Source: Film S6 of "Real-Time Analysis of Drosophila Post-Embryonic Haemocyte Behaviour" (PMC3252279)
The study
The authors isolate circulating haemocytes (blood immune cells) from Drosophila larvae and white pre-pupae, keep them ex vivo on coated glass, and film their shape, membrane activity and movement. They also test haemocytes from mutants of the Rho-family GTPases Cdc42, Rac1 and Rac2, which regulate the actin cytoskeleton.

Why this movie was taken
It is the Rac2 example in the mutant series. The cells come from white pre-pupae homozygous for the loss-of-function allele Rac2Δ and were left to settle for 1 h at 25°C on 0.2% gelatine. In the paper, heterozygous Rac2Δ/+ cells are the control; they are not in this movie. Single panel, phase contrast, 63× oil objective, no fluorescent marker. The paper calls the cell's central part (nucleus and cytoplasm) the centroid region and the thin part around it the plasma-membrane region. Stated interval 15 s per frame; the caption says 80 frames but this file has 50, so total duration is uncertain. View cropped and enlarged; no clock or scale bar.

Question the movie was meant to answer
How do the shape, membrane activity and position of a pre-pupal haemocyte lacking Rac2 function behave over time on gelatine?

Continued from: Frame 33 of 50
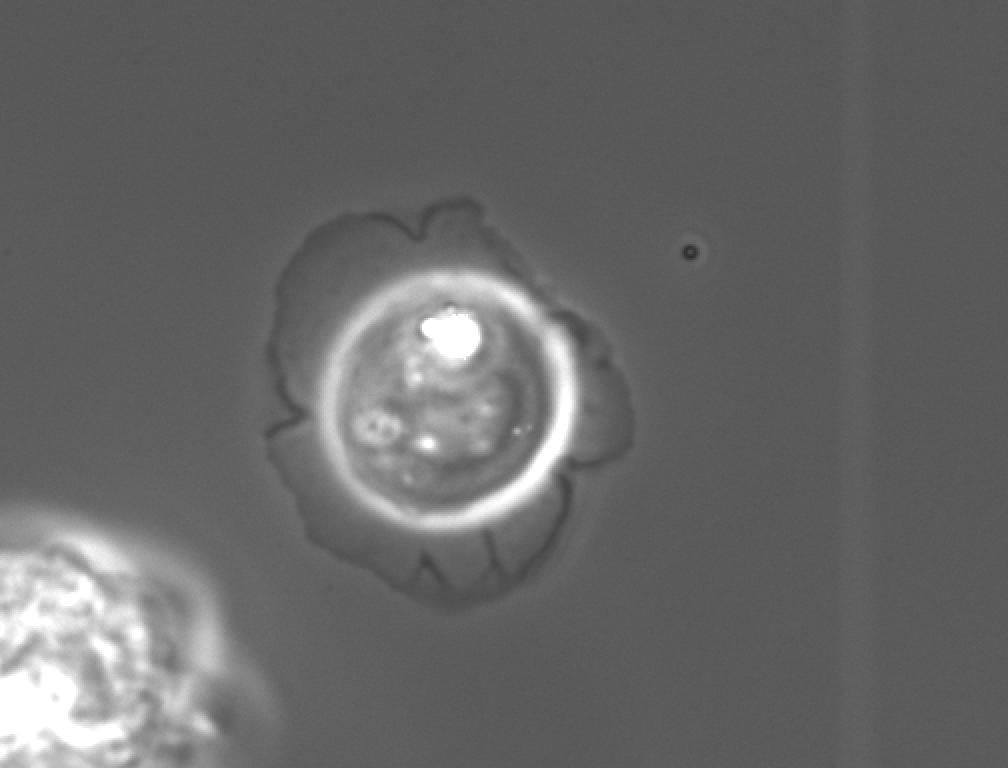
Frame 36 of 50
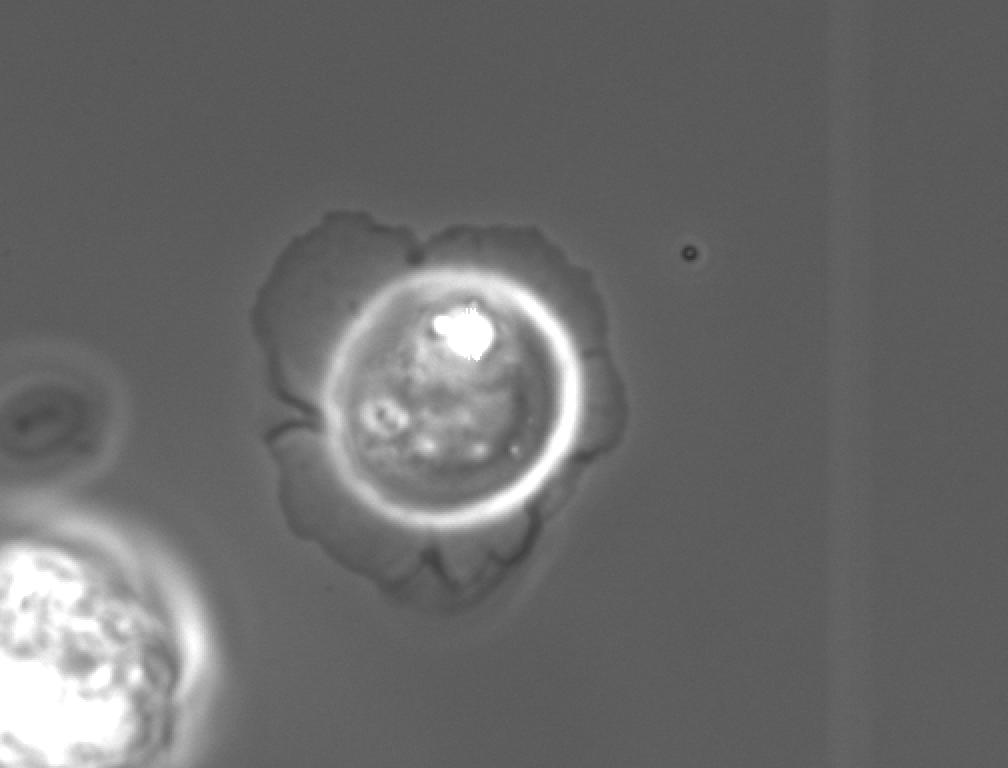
Without Rac2, the central cell now rebuilds one nearly continuous sheet along its upper far flank. Over about 45 s, scalloped lamella fills the gap between the upper lobe and the far lobe, leaving only a short pleat where they join, as expected if another Rac drives branched actin assembly on both sides.

Elsewhere contraction or weak adhesion wins. The upper V-shaped notch deepens to a dark knot near the centroid. On the neighbour-facing flank, the cleft first opens into a rounded slot, then narrows to a slit that reaches the centroid between dark, folded edges. The lower far lobe draws into a thick fold, though faint lamella forms beside it. The centroid shifts only slightly toward the growing sheet, while its granules and vacuole turn together by about 8°, perhaps under uneven pull from the skirt.

The neighbour completes its withdrawal into a smooth, rounded edge. A defocused body enters beside it, probably floating above the gelatine; its identity is uncertain.

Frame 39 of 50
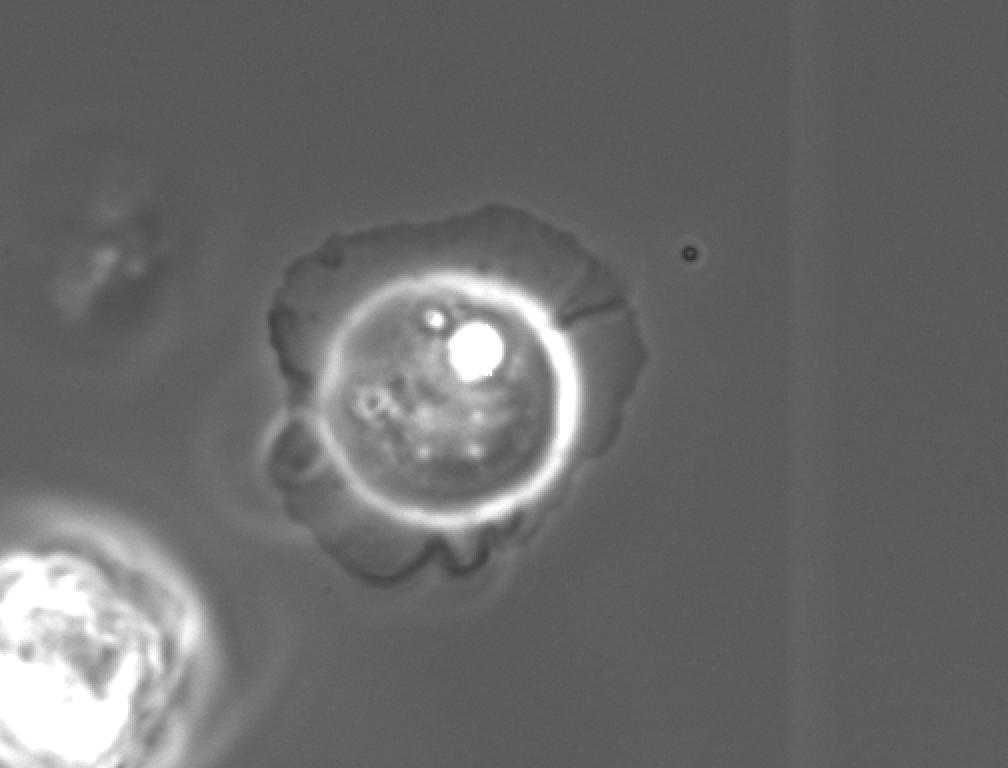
Without Rac2, the central cell heals its deepest upper notch and builds a continuous sheet across its upper and far flanks. Over about 45 s at the stated interval, lamella fills the notch, its dark knot disappears and the far edge advances, probably through actin assembly driven by another Rac. A radial pleat lengthens sharply behind that advancing edge, suggesting that the sheet is again under uneven tension.

The other flanks lose ground. The lower margin draws inward and darkens, while the lower far lobe shrinks into a short, jagged fold, consistent with contraction and loss of grip. The neighbour-facing cleft shortens to a shallow notch, partly because the margin above it withdraws. The centroid stays put, though its granules and vacuole keep turning together, supporting the earlier idea of uneven pull.

The floating body drifts across and sharpens, apparently ending over the notch; overlap does not establish adhesion or uptake. The neighbour remains rounded.

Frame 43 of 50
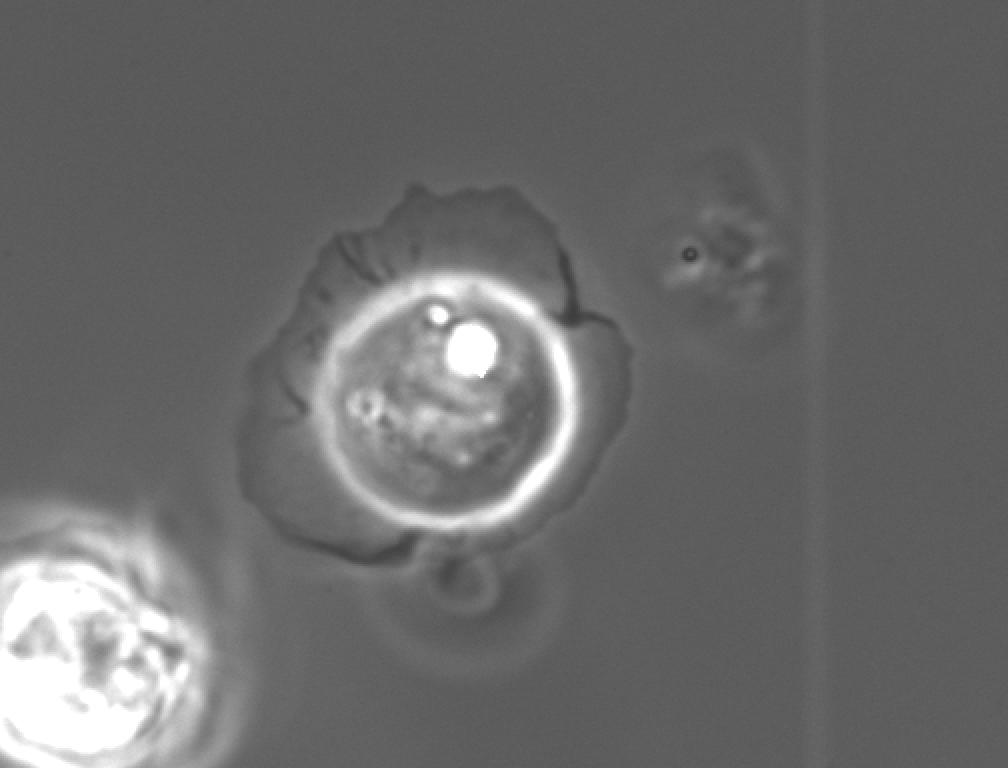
Without Rac2, the central cell shifts its protrusion toward the neighbour while its far-flank sheet splits. Over about 60 s at the stated interval, lamella fills the neighbour-facing notch, leaving a short hooked pleat, and spreads into a broad lobe. This is consistent with local branched-actin assembly through another Rac. The upper margin also advances, but the corner beside it draws in and wrinkles into several radial pleats.

On the far flank, the pleat begins to open as a notch within about 30 s, then deepens between dark folds as the adjoining sheet withdraws. Here a pleat clearly did precede yielding, as it did not visibly before the upper split. The lower margin thickens and retracts, while thin lamella replaces most of the jagged fold next to it. The centroid stays put.

The floating body drifts round the neighbour-facing skirt to just beyond the lower edge. No uptake is seen, and whether the cell holds it loosely cannot be told. A second defocused body crosses the upper skirt and moves on much faster. The neighbour stays rounded, with a slightly rougher margin.

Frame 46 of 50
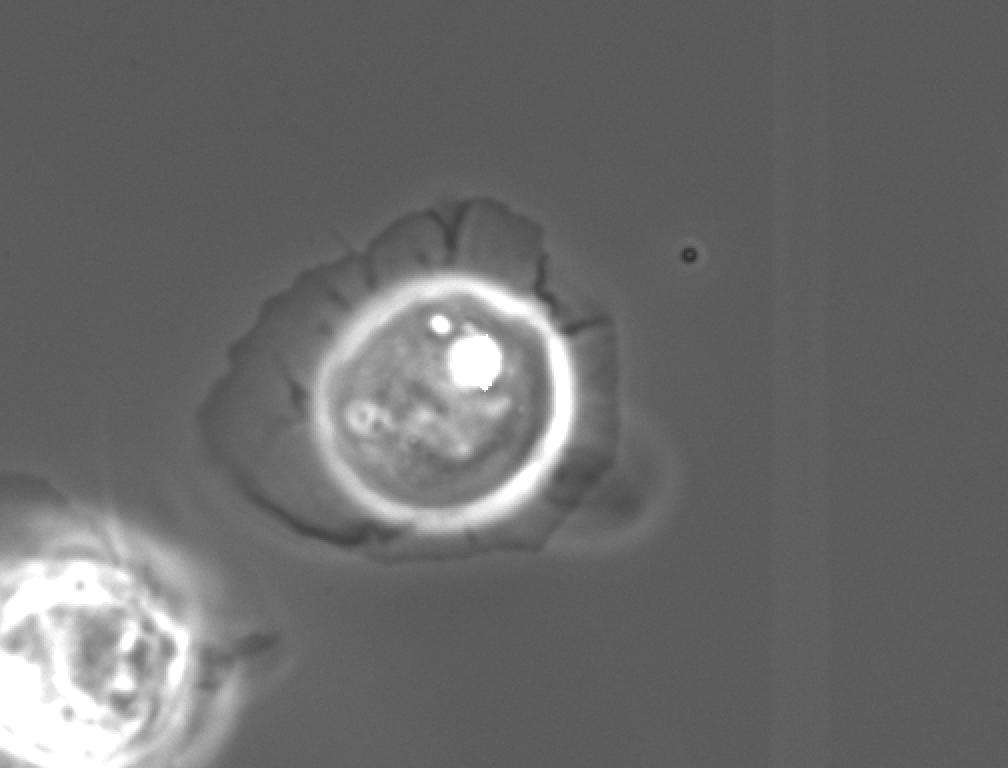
Without Rac2, the central cell now protrudes mostly toward the neighbour while its upper and far flanks pull back. Over about 45 s, the neighbour-facing lobe advances into a broad, angular sheet and the wrinkled corner beside it fills outward. Thin lamella also spreads along the lower margin, past one end of the thick fold, again suggesting that another Rac supports new actin assembly beside failed edge. The upper sheet starts to split within about 15 s, and its notch deepens into a Y-shaped fold as margin withdraws, probably from contraction exceeding adhesion. The far lobe draws in slightly and its gap widens. Despite this asymmetry, the centroid stays put.

The floating body moves round the lower edge to the lower far flank, close to the skirt throughout, whereas the other body leaves the field quickly. Loose tethering is possible, though slower flow around the cell fits too.

The neighbour resumes spreading with a faint sheet containing a dark, spike-like fold, so its rounding was reversible.

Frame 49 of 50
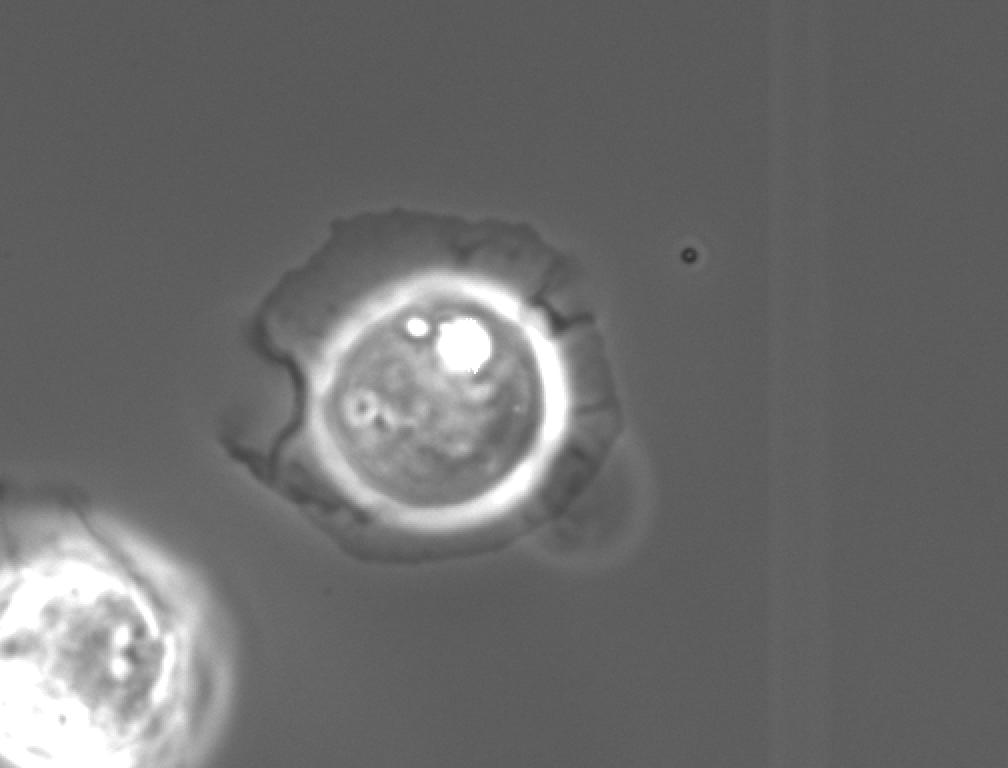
Without Rac2, the central cell abruptly loses the broad lobe it had built toward the neighbour, while rebuilding skirt almost everywhere else. The lobe's margin fades over about 30 s at the stated interval. In the next frame most of the sheet has gone, leaving a deep bite nearly at the centroid, rimmed by dark folds along the old pleats. The far-flank sheet failed in this same sequence, so thinning or lifting before a fast, tension-driven collapse looks like a recurring route. The hooked pleat again marked where the sheet yielded.

Meanwhile, lamella fills the upper notch, joins the wrinkled corner into one scalloped sheet and partly bridges the far gap. The lower margin advances as its thick fold breaks up, probably through actin assembly under another Rac. The centroid barely moves, but its granules and vacuole turn back by about 10°, as if the pull from the skirt had changed direction when the lobe failed.

The neighbour withdraws its spiked sheet, so its respreading there was brief. The floating body stops beside the lower far edge and hardly moves for the rest of the interval, which strengthens the case for loose tethering, though it may simply have settled.

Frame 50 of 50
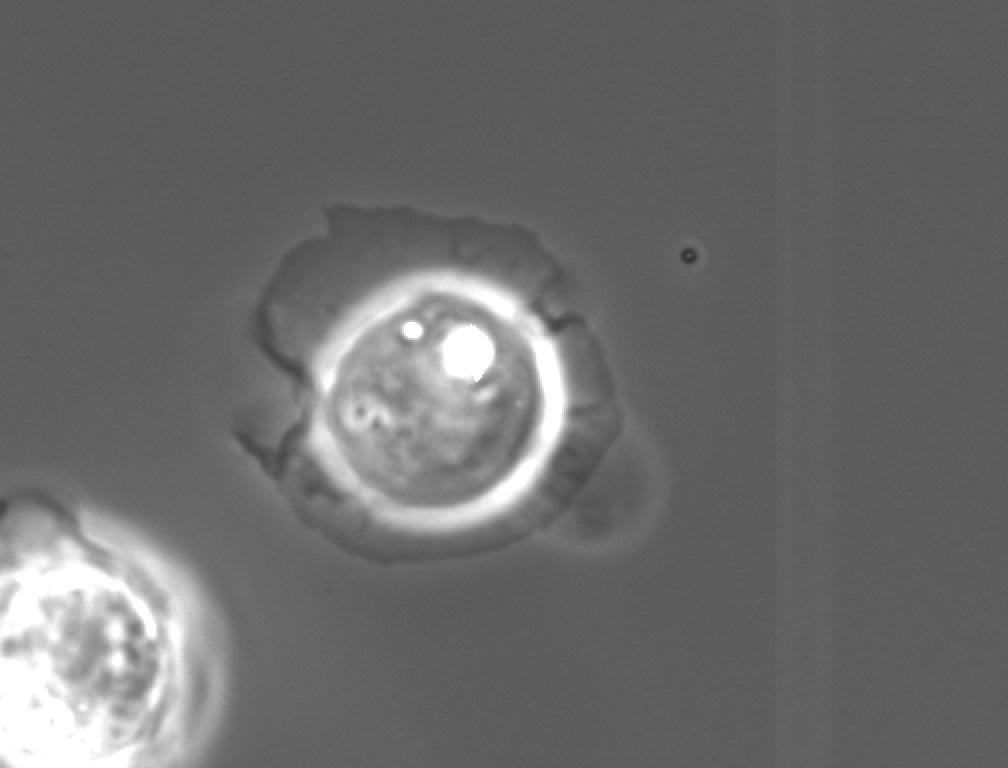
Without Rac2, the central cell finishes collapsing the failed lobe while already spreading beside it. Within this one interval, about 15 s as stated, the last strip of skirt at the bottom of the bite draws in almost to the centroid and the spike-like remnant on its lower rim shortens, as expected if contraction is still gathering poorly attached membrane. The upper rim meanwhile unfolds downward, narrowing the bite to a V-shaped notch. The adjoining margin bulges outward as two unequal lobes with a step between them, probably separate sites of actin assembly under another Rac. The dark hook in the far gap becomes shorter and more curved.

On its upper flank, away from the spiked sheet it has just withdrawn, the neighbour folds a second sheet into a hollow-looking arch, more like a curling ruffle than uptake, though a bleb is possible. The floating body stays beside the lower far edge.

The centroid has made no clear journey: this cell can protrude, retract and repair its skirt without Rac2, but only the missing control could show whether its lack of travel is due to that loss.

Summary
A pre-pupal haemocyte spreads by assembling branched actin behind its edge, gripping the substrate and pulling detached membrane back by contraction and actin flow. At the stated interval, the movie lasts about 12 min. Without Rac2, the central cell never settles into one spread shape. One lobe crumples by 45 s and new lamella replaces it by 1.5 min; the footprint is smallest near 1.25 min and grows until about 5 min. From about 3 to 6.5 min, protrusion shifts around the perimeter, and a far-flank sheet forms and collapses. The upper skirt splits near 8 min, across a step that may hide a pause, then heals by 9.5 min. A lobe toward the neighbour grows from about 10 to 11 min and collapses by 12 min, while other margins re-extend. The centroid stays tall, round and nearly stationary. Another Rac, such as Rac1 or Mtl, probably drives repair, while contraction and weak adhesion probably cause failure; none of these was measured. The neighbour, sampled at the field edge, also cycles between spreading and rounding.

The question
This movie answers the question partly. It clearly describes one Rac2Δ cell: shape changes continually in the skirt but little in the centroid; membrane activity is vigorous, local and reversible (frames 1–7, 24–27, 33–39, 46–50); and position hardly changes. Once the drift of a nearby speck is subtracted, the centroid ends only about 4% of its diameter from its start, so no travel is resolved. Rac2 is therefore not strictly required for protrusion, ruffling or repair here.

Little of this is special to the mutant. In Film S1, a non-polarised w1118 cell on the same gelatine also folds a whole sheet against its centroid in about 45 s (its frames 36–39), regrows lamella outside the fold within the next minute or so, carries radial pleats and stays near its place; normal pre-pupal migration in culture is confined too (PMC3863427). The w1118 cell has a broader skirt and a flatter centroid, so modest spreading is the better candidate for a Rac2 effect. That compares one example cell with one other, and w1118 is not the Rac2Δ/+ control; matched controls, more cells and certain timing are still needed.

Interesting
First, sheets faded before collapsing at frames 24–27 and 46–49. On the far flank the rim lost about two fifths of its contrast over frames 22–25, while the upper margin did not. Lamella may thin or lift before tension folds it. I am moderately sure of the sequence, less of the cause. Weak grip need not mean misplaced integrin: in other work the integrin Myospheroid was spread normally on Rac2Δ haemocytes from parasitized larvae but mislocalised in Rac1 mutants (PMC3095607). Interference reflection or TIRF imaging with actin and adhesion markers, with and without myosin inhibition, would test it.

Second, some pleats preceded splitting (frames 24–27, 39–43, 46–49). The frame 33 cleft had no visible precursor, but an interruption there could have hidden one. Pleats may mark weak adhesion or concentrated tension. Confidence is low to moderate; tracking many pleats against traction maps and adhesion markers, in mutants and controls, would test prediction.

Third, a floating body travelled round the skirt from frame 39 and then stayed almost still beside it in frames 46–50, without visible uptake. It may have been loosely tethered or merely settled. Rac2 mutant haemocytes encapsulate parasitoid eggs poorly in other work (PMC3095607, PMC13395357), but a defect here is a guess. In lamellocytes Rac2 and Cdc42 act through the formin Frl, not Arp2/3 (PMC13395357), so a Cdc42–formin route is an alternative to another Rac for the sheets seen here. Labelled particles, z-stacks and gentle flow could separate binding from engulfment, and Arp2/3 inhibition could separate the two actin routes, in both genotypes.

